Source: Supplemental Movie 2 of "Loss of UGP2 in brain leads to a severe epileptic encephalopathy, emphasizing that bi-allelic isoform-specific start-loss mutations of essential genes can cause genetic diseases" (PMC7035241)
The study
The authors study a UGP2 start-codon variant found in children with severe epilepsy, developmental delay and visual disturbance. UGP2 is an enzyme that makes UDP-glucose. They use patient cells, human stem cells and zebrafish with mutations in the two fish homologs, ugp2a and ugp2b.

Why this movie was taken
It is the wild-type control for observing the eyes of live larvae; a companion movie shows a ugp2a/ugp2b double mutant. Larvae were anaesthetised in tricaine, mounted in low-melting agarose and imaged on a Leica SP5 with a 20x water-dipping lens. Eye movements were counted over 2 min at 4 days post-fertilization; the age of this larva is not stated separately. The single panel is greyscale and looks like transmitted light, with no marker colour visible. Printed labels run from 0 s, 0 µm (Z) to 117 s, 176 µm (Z) over 45 frames (about 2.7 s and 4 µm per frame), so focal depth changes along with time. No scale bar is visible in the supplied frames.

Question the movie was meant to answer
Do the eyes of a wild-type larva change position during about two minutes, and if so, when and how?

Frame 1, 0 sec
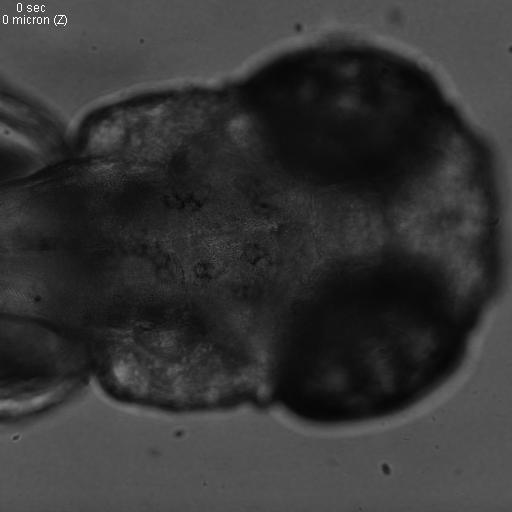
The oculomotor system of a wild-type zebrafish larva is being filmed through the intact head. Each eye is a retinal cup around a lens, backed by pigment epithelium whose melanin blocks the transmitted light, so the eyes stand out as two dark domes flanking the paler brain and snout. In zebrafish generally, six extraocular muscles turn each eye, driven by cranial nerves III, IV and VI. Hindbrain circuits trigger fast saccades, then hold gaze between them, and by 4 days larvae make such movements spontaneously. Tricaine, which blocks voltage-gated sodium channels, can dampen this output, so any movement would show that the circuit still fires under this sedation.

This larva sets the baseline for the ugp2a/ugp2b mutant. UGP2 makes UDP-glucose, needed for glycogen synthesis and as a precursor in glycosylation; how its loss might reach eye control cannot be judged from this animal.

At 0 s the head is intact, with both eyes well pigmented and scattered pigment cells, probably melanophores, over the brain. The eyes sit somewhat asymmetrically, which may reflect gaze or a tilted mount. One frame cannot reveal movement, and because focus shifts with time, only a turn of the eye relative to the head will count.

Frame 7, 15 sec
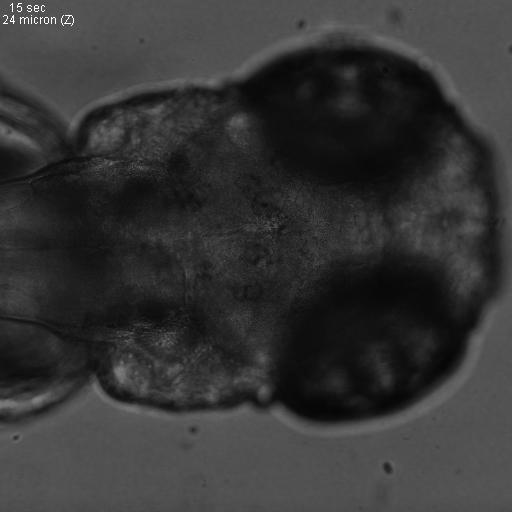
Both eyes hold their position through the first 15 s. Each pigmented cup keeps the same outline and angle against the snout and brain, and the pale patches within each eye stay in place, so no turn is visible. Fixation is an active state: in zebrafish generally, hindbrain integrator neurons keep the extraocular motor neurons firing to hold an eccentric gaze. Here the stillness could equally mean relaxed muscles under tricaine, and the frames cannot separate the two. Spontaneous saccades in larvae are often many seconds apart, so this pause is not abnormal. Sampling every 2.7 s could miss a quick out-and-back flick, but not a sustained shift.

What does change is the brain region in focus. The pigment cells over the brain blur while the midline and a fine transverse boundary, probably near the midbrain–hindbrain junction, sharpen, as expected if the focal plane is passing below the skin. The asymmetry between the eyes persists, still fitting either a tilted mount or held gaze.

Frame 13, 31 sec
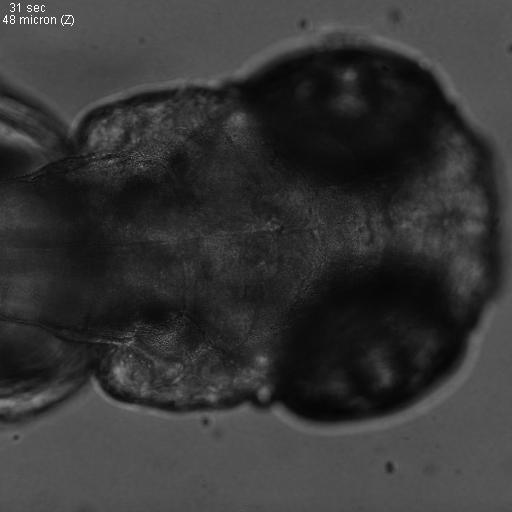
The eyes stay at rest for a second stretch: from 15 to 31 s neither pigmented cup turns against the snout or brain, and the pale patches inside each eye keep their places in every sampled frame. No gaze shift has therefore lasted long enough to be caught in the first half-minute, whether because the circuit is between saccades or because tricaine is dampening it.

The lack of drift is also informative. In young zebrafish larvae the hindbrain integrator is typically leaky, so an eccentric gaze tends to slide back toward centre over seconds, especially without visual feedback. The unchanged asymmetry between the eyes now fits a tilted mount or resting posture somewhat better than an actively held gaze, though stable fixation remains possible.

The brain midline and the finely textured tissue behind the eye, probably near the ear, look clearer because focus is moving deeper, not because tissue is moving.

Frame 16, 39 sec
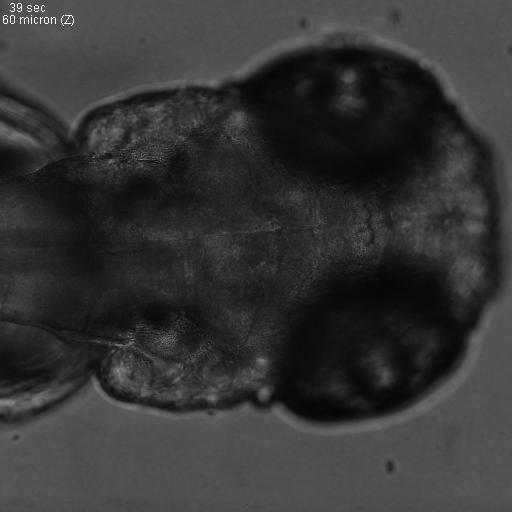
The oculomotor system stays quiet from 31 to 39 s. Neither eye turns in its socket: both pigmented cups keep their angle to the snout and midline, and the pale patches inside them stay in place in every sampled frame. The fixation or rest described earlier therefore now spans almost 40 s at this sampling rate. That is a long gap for an alert larva, which typically makes spontaneous saccades every several seconds to tens of seconds, so partial suppression by tricaine becomes somewhat more plausible. It does not show that the circuit is silent.

The head and anterior trunk are just as still, with no twitch or shift of the skin outline, as expected when tricaine and agarose together restrain body movement. This steady head is a useful reference, because a later turn of the eyes against it would point to the extraocular muscles. The slight changes in texture in the brain and behind the eye, probably around the ear, fit the deepening focus and not tissue movement.

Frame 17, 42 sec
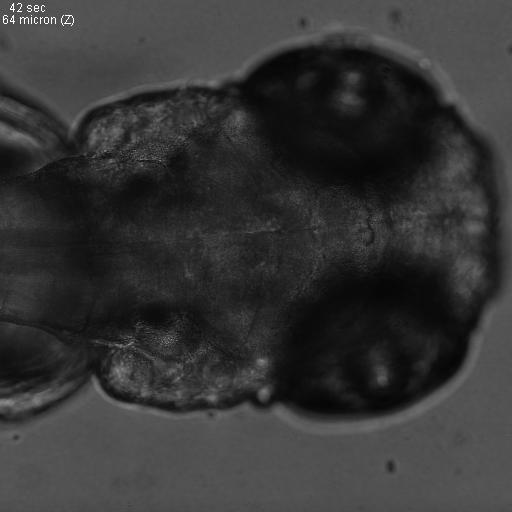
The oculomotor circuit has now fired: both eyes turn in their sockets between 39 and 42 s. In the eye lying slightly farther back, the snout-side rim swings inward, opening a gap beneath the skin, while the rear rim moves out, a nasalward turn of roughly 7°. In the opposite eye the rear rim pulls inward and the snout-side rim swings out, a temporalward turn of about 4 to 7°. The head outline stays fixed, and one 4 µm focal step would not shift opposite rims in opposite directions.

This paired shift fits a conjugate horizontal saccade, although 2.7 s sampling hides its speed. The size is ordinary: spontaneous saccades of older larvae in the dark span 2 to 28° [PMC8260785]. In larval zebrafish, abducens motor neurons pull one eye temporally through the lateral rectus, while abducens internuclear neurons recruit oculomotor neurons to the other eye's medial rectus [PMC6936144]. That pathway probably acted here, so tricaine has not silenced it.

The turn changes the asymmetry between the eyes, but does not by itself show whether the opening posture was rest or held gaze.

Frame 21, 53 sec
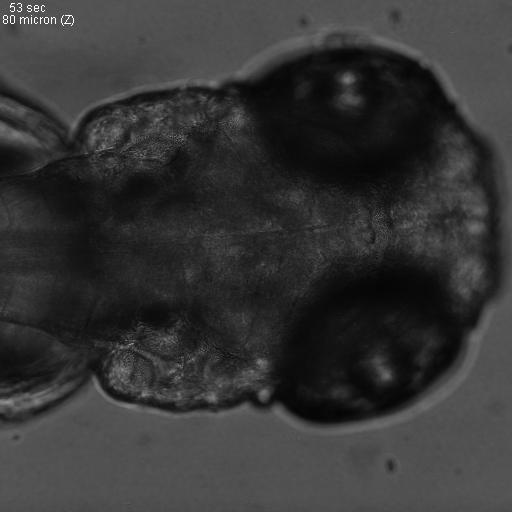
The oculomotor system holds its new gaze imperfectly and then reverses it. From 42 to 47 s each eye slides about 1 to 2° back toward its opening posture, as expected when a leaky hindbrain integrator lets muscle drive fade after a saccade. Between 47 and 50 s the opposite eye's rear rim swings outward and its snout-side rim inward, a nasalward turn. The eye lying farther back turns temporalward by 53 s, its snout-side rim meeting the skin while a gap opens behind. Each eye thus returns to near its pre-42 s posture, perhaps slightly past it, inside a still head.

Each eye switched within one sampling step, far faster than the slide before it, so this looks like a second, oppositely directed conjugate saccade and not leak alone. Lateral and medial rectus drive probably swapped between the eyes, with their antagonists relaxing. Such alternation is the usual pattern in larvae moving their eyes spontaneously in the dark [PMC8260785].

The apparent one-frame lag need not mean the eyes moved separately: in a line-by-line scan, a saccade between scanning one eye and the other would look staggered. The slide back suggests that the opening posture lay nearer rest than the 42 s gaze did.

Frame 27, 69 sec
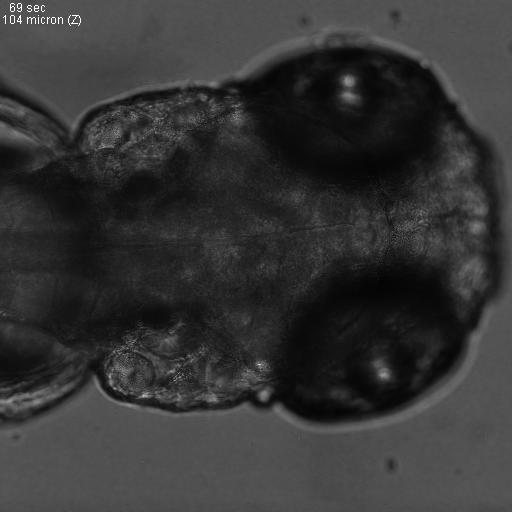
The oculomotor system is back in a steady phase: from 53 to 69 s neither eye jumps, and both stay near the posture reached by the second saccade. The eye lying farther forward creeps perhaps 1 to 2° temporalward, and the other by about 1° nasalward, as if the reversal had slightly overshot and muscle drive was settling. The deepening focus could account for part of so small a change. This posture, similar to the one held for the first 39 s, probably lies near the eyes' resting position, where little sustained muscle drive is needed, though a well-held gaze would look much the same. The 42 s turn then looks more like a brief excursion from rest.

Behind the eye, curved walls and a rounded, cobbled compartment, probably part of the inner ear, sharpen as focus deepens without moving. The head has stayed still throughout, so a vestibulo-ocular reflex to head rotation is an unlikely cause of the two turns. Spontaneous hindbrain saccade commands fit better, although a visual trigger cannot be excluded.

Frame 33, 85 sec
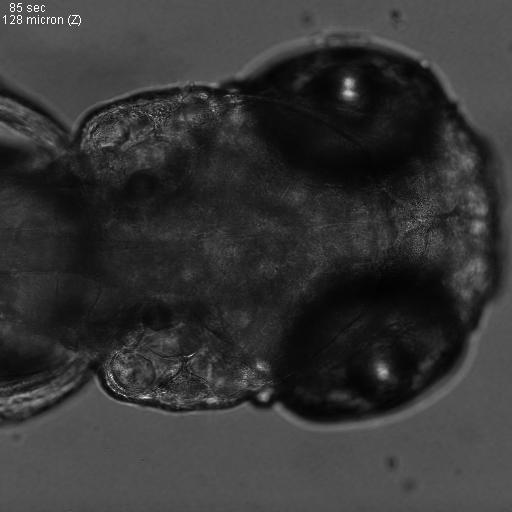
The oculomotor system stays quiet from 69 to 85 s, so the posture reached by the second saccade has now lasted about 32 s. Neither cup turns against the skin or snout in any sampled frame; the slight reshaping of the bright spots within the eyes fits deepening focus through the lens, because the rims stay put. With no slide toward another position over this time, a near-resting gaze becomes more likely, although a stable integrator could do the same.

The larva's activity so far is two opposite turns, about 8 to 11 s apart, between long quiet periods. Such sparse output could reflect tricaine lowering the excitability of the saccade circuit or ordinary variation in a spontaneous rhythm; one animal cannot separate these.

Behind the eye, fine walls converge in what is probably the inner ear, perhaps its semicircular-canal pillars. They come into focus without moving, and the head remains still.

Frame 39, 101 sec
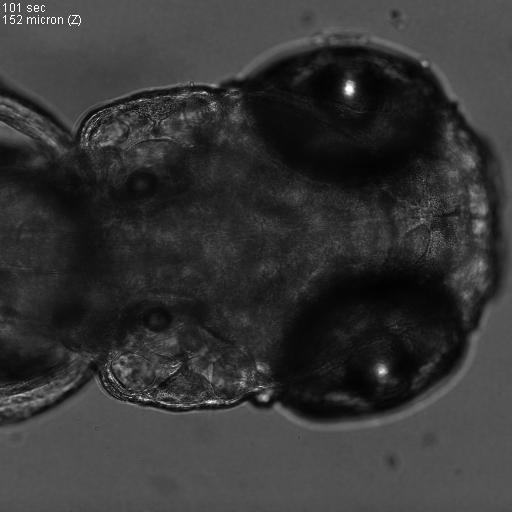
The oculomotor circuit fires a third time, between 85 and 87 s, after about 32 s of quiet. Both eyes turn in the same directions as at 42 s: the eye lying farther back goes nasalward, its snout-side rim leaving the skin while its rear rim moves out, and the opposite eye goes temporalward. Each turns about 7°, while the head and ears stay in place, so this again fits a conjugate saccade.

The gaze is then not held. From 87 to 101 s both eyes slide back smoothly, losing roughly half of the turn, mostly between 90 and 98 s. The head does not move with them, and the slide runs opposite ways in the two eyes, so it looks like leak of the velocity-to-position integrator, with elastic tissue pulling the eyes toward rest. In 5-day larvae in darkness such drifts decay with time constants of about 2 to 4 s [PMC5050213]; this one is slower, but lighting and tricaine dose may differ. The posture before the turn was therefore probably near rest.

Deeper focus now sharpens a pair of dark, round bodies, one on the inner side of each ear, probably otoliths, perhaps the saccular pair. In larvae it is the utricular otoliths that drive eye movements during head tilt [PMC2941499]; with the head still, no such drive is evident.

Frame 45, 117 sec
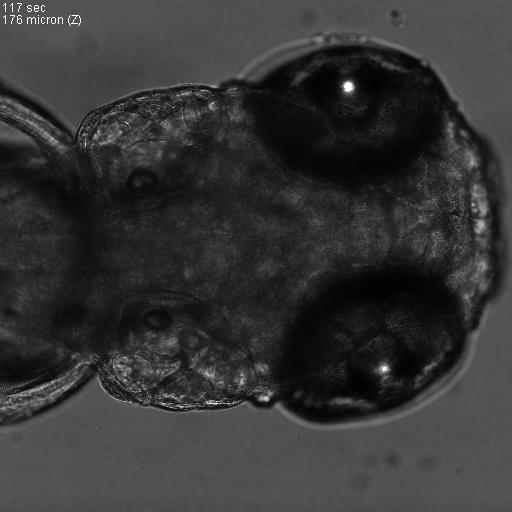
The oculomotor circuit fires a fourth time. Both eyes hold almost still from 101 to 109 s, the backward slide having nearly stopped, and then turn. In the eye lying farther forward, the snout-side rim pulls away from the skin, a small nasalward turn of about 2 to 3°, under way by 111 s. In the eye lying farther back, by 114 s the rear rim has moved inward, widening the gap beneath the skin, while the snout-side rim swings out, a temporalward turn of 5 to 6°. The head and ears shift only slightly, so deepening focus or a body jolt is a poor explanation.

This looks like a conjugate saccade opposite to the one at 87 s, in the same direction as the second, probably driven by the lateral rectus of the rear-lying eye and the medial rectus of the other. The forward-lying eye's snout-side edge looks torn across one scan line at 111 s, as expected if the saccade struck while the scan crossed that eye after finishing the other, so the eyes may have moved together. The farther-back eye ends beyond its posture at 85 s, and both stay near the new gaze to 117 s.

This wild-type larva therefore shifts gaze near 42, 47–53, 87 and 109–114 s: paired, alternating output that persists under tricaine.

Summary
In this wild-type larva, the oculomotor system keeps the gaze near one posture for long periods, broken by sudden paired turns of both eyes. In zebrafish generally, hindbrain commands drive the lateral rectus of one eye and, through abducens internuclear neurons, the medial rectus of the other [PMC6936144]; integrator neurons then hold the new gaze, leakily in young larvae.

Both eyes stayed still until 39 s. By 42 s the eye lying farther back had turned nasalward and the other temporalward. They slid back slightly, then reversed between 47 and 53 s. After about 32 s of quiet, by 87 s they turned about 7° in the first direction again, slid roughly halfway back by 101 s, and turned in the reverse direction from about 109 to 114 s.

The head stayed almost still while deepening focus revealed the brain and then the ears, so the turns probably came from the extraocular muscles. Gaps of 40 and 32 s are long but within the 2 to 50 s range of older larvae in the dark, whose median is 11 s [PMC8260785]; tricaine may contribute.

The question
Yes: the eyes change position quickly at four times, near 42 s, 47–53 s, 87 s and 109–114 s. Each change is a paired turn in which one eye moves nasalward and the other temporalward, fitting conjugate horizontal saccades that alternate in direction. They also drift slowly back after the first and third turns. The frames at 39 versus 42 s, 47–53 s, 85 versus 87 s and 109–114 s show the turns; 87 versus 101 s shows the drift. The movie answers only partly how: sampling every 2.7 s hides saccade speed and could miss brief flicks, and muscles and neurons are not visible. The companion double-mutant movie shows no comparable turn over the same span, but one animal of each kind cannot set a rate or explain the mutant.

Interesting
1. After the turns at 42 and 87 s both eyes slid back toward the posture held during quiet periods. That posture is probably near rest, and the integrator leaks during excursions. Confidence is moderate, because few holds were sampled and focus was changing. Fast imaging at fixed focus, in light and darkness and with and without tricaine, could measure the drift.

2. The eye turning nasalward appeared to move one frame before its partner in both reversals. Line scanning is the likelier cause: at 111 s that eye's edge looks torn across one scan line, as if the saccade began after the other eye had been scanned. Confidence in a real delay is low. A high-speed camera exposing both eyes together would decide.

3. Deeper frames show paired round bodies, probably otoliths, and fine partitions resembling canal pillars. In other work, outgrowth of the projections that form pillars needs hyaluronan and the enzyme that converts UDP-glucose to its precursor [PMC9458858], so the ear could be sensitive to ugp2 loss and so affect gaze reflexes. This is speculative. Ear morphology, hyaluronan staining and tilt-evoked eye movements could be compared in mutants, with enzyme rescue.

